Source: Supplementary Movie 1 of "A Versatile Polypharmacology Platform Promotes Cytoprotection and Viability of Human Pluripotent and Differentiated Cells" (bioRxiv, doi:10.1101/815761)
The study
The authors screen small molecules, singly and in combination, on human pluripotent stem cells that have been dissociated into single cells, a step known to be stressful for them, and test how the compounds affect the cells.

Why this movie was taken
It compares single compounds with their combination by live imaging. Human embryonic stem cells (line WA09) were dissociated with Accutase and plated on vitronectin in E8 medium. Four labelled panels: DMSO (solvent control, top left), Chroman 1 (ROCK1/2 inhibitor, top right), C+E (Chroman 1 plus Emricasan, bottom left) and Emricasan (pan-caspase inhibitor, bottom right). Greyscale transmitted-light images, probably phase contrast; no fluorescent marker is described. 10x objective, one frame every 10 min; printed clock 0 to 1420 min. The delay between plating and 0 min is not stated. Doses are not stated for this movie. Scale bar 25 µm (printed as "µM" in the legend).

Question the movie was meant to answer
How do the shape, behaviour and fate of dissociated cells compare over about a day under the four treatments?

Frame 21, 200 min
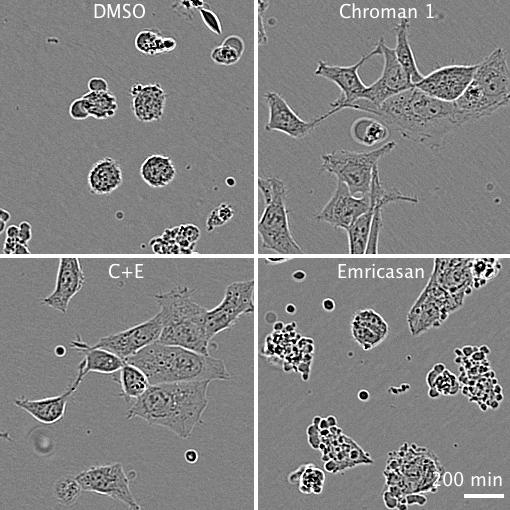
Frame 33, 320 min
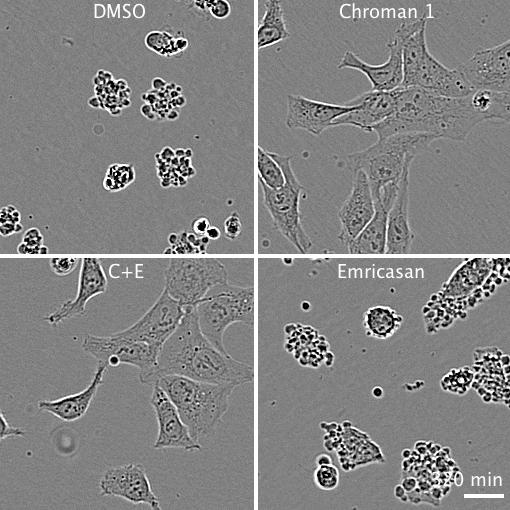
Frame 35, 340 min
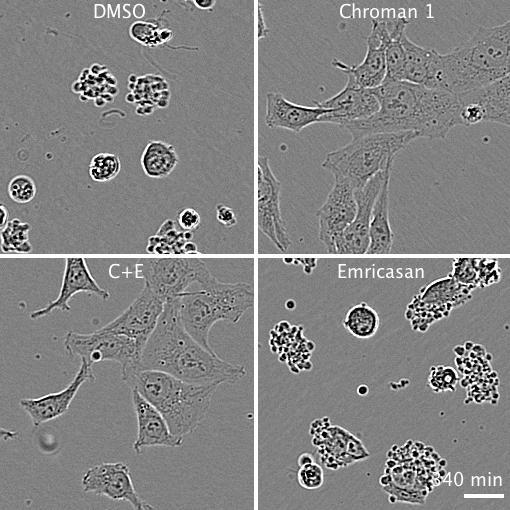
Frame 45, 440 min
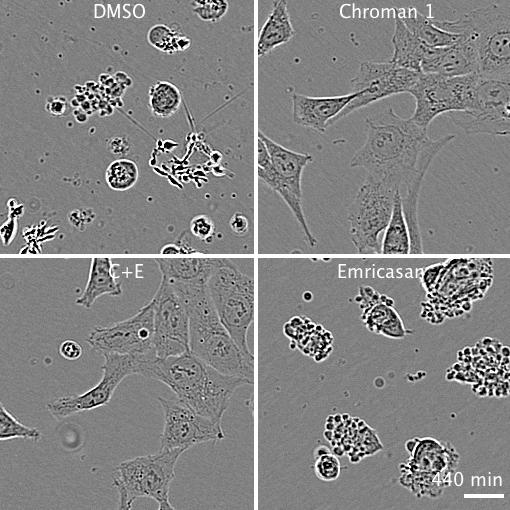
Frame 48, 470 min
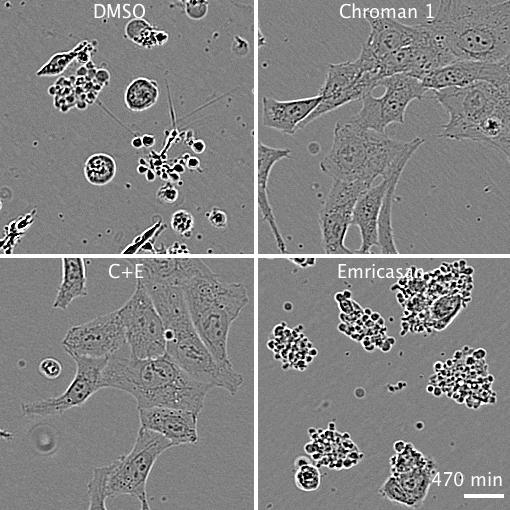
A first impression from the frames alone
Very long, fine threads appear among DMSO cells and become taut lines between cells as one of them shatters. A faint curly thread is visible near the dense uppermost cell at 340 min, and two long wavy threads lie free at 360 min. By 400 min fine lines reach several cells and converge on the cell that has just broken into beaded strands. Straight lines remain at about 440-480 min, while a dark pointed body lodges beside the neighbouring burst cell at 470 min. The notes do not explain these threads. They are many cell diameters long and start free and wavy, so simple retraction fibres are unlikely. It is known that lysed cells release sticky DNA that tangles dissociated cells. Inference: they may be DNA or membrane strands from dying cells that tether neighbours and trap corpses, and may even pull on fragile cells. A textile fibre is the main dull alternative. Similar threads appear in DMSO near 810-850 min and beside the Chroman 1 sheet near 850-970 min.

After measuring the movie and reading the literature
Dead stem cells sprout long beading threads
In the one solvent-only field, fine threads up to about 90 µm long appeared around 5 of 9 dead stem-cell remains, two or more hours after those cells had died; some of the threads turned beaded and they were mostly gone within about an hour, but what they are made of was not tested.

First, what is missing. The movie has no membrane dye, DNA dye or death dye, one field per treatment and a frame every 10 min. So what the threads are made of, what causes them and whether caspases are needed are untested.

What is seen: human embryonic stem cells left in solvent alone bleb, break up and die, and threads later appear around their remains. At 330 min the dense top body has only a looped arc against its surface. At 340 min two threads stand out from it, and by 350-410 min two to four wave with free ends, up to about 88 µm long. They are smooth at 360 min and beaded at 370.

Of 9 dead bodies that I followed in this field, 5 had a burst of threads and 4 did not. All 5 bursts came at least about 130 min after the body was already dead or broken. Assignment is by position, and some threads also drift freely. My measure of thread length peaks for the top and upper-right bodies but not for the central one, where the burst rests on the images.

I first thought the bursts marked the swelling of the remains. The count went against it: 3 of 5 fit, 2 swell later, and the 4 bodies without threads also swell.

The first reader joined these threads to the taut lines at 400-480 min. Those are protrusions of the central cell as it shatters. One has a free tip at 390 min and then reaches the left neighbour; the other swings through about 108° and folds, so it ties nothing. Pulling and trapping are not shown.

No thread was seen in sampled Emricasan or C+E frames, and one drifted into Chroman 1. A pasted thread was found in Emricasan in 91% of trials as a short segment, though only 3% as a long one. The order matches the caspase-3 blot, but Emricasan has few corpses.

The best reading is membrane tubes of dying cells, like the beaded apoptopodia of monocytes, which are sudden, multiple, long and fragment. DNA strands and lipid tubes remain possible. The preprint's text, Figs 2, 7, 8 and Supplementary Fig. 8 show no such threads. What is left as new is the cell type and the lateness, since known protrusions come before lysis. I call it a new case of a known kind.

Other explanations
1. DNA/chromatin strands from lysed cells (0.17). For: lateness, fan of many strands. Against: beading and dots; naked DNA is hard to see at 10x. Needs a DNA dye or DNase; not excluded.
2. Passive lipid tubes or myelin figures from secondary-necrotic remains (0.13). For: lateness, beading. Against: the 4 DMSO bodies without bursts also swell or carry a pale lobe, as do about 3 Emricasan corpses without threads.
3. Drifting fibres, dirt or filamentous microbes snagging on bodies (0.08). For: some threads do drift. Against: sudden bursts around 5 bodies, beading, loss, no build-up by 1420 min.
4. Focus change mimicking beading (0.05). Against: bodies stay equally sharp at 360-380 min and beading recurs at 550 min. It could still explain part of the SD change, which eases again at 400 min.
5. Taut tethers that pull cells (0.02 as a general account). 1 of 2 lines touches a neighbour; no pulling measured.

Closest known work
Nearest, opened in passages: PMC4490561, Atkin-Smith 2015. Apoptotic THP-1 and primary monocytes, as blebbing ends, suddenly put out many thin protrusions up to eight cell lengths, beads-on-a-string, which fragment; in Jurkat cells with contraction blocked and PANX1 inhibited a smooth apoptopodium became beaded within 10 min. Same: sudden, multiple, long, smooth-to-beaded, fragmenting. Differs: blood cells there; here stem cells, no dye, no inhibitor, and >=130 min after death.
PMC6525174 (opened in passages): string-like protrusions in early apoptotic THP-1 cells with little PI uptake.
PMC12401683 (opened in passages): protrusion and fragmentation come before secondary necrosis.
PMC7210108, PMC6288192, PMC10657445: seen in search only.
Left as new: the cell type and the late timing. No search hit showed this in human pluripotent cells; the index is partial.

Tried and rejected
Swelling as trigger: rejected as a rule after counting all 9 bodies. Automatic clear-swelling area: failed, near zero where swelling is visible. Ridge length around bodies: clear peak for upper right (44 to 217 µm, 780-790 min) and a rise for the top body (0 to 94), but no peak of its own for the central body at 600-660 min, where values of 31-115 match background; its peak at 790-800 is the neighbour's fan. Ridge census: invalid for Chroman 1 and C+E (cell borders), and in DMSO also counts debris. Pasted-thread test passes only at the shorter cut-off, 3% at >=30 px. Pulling by centroid distance: segments merged, inconclusive. Bead period: weak peaks. Searches for myelin figures and DNA strands: no close match.

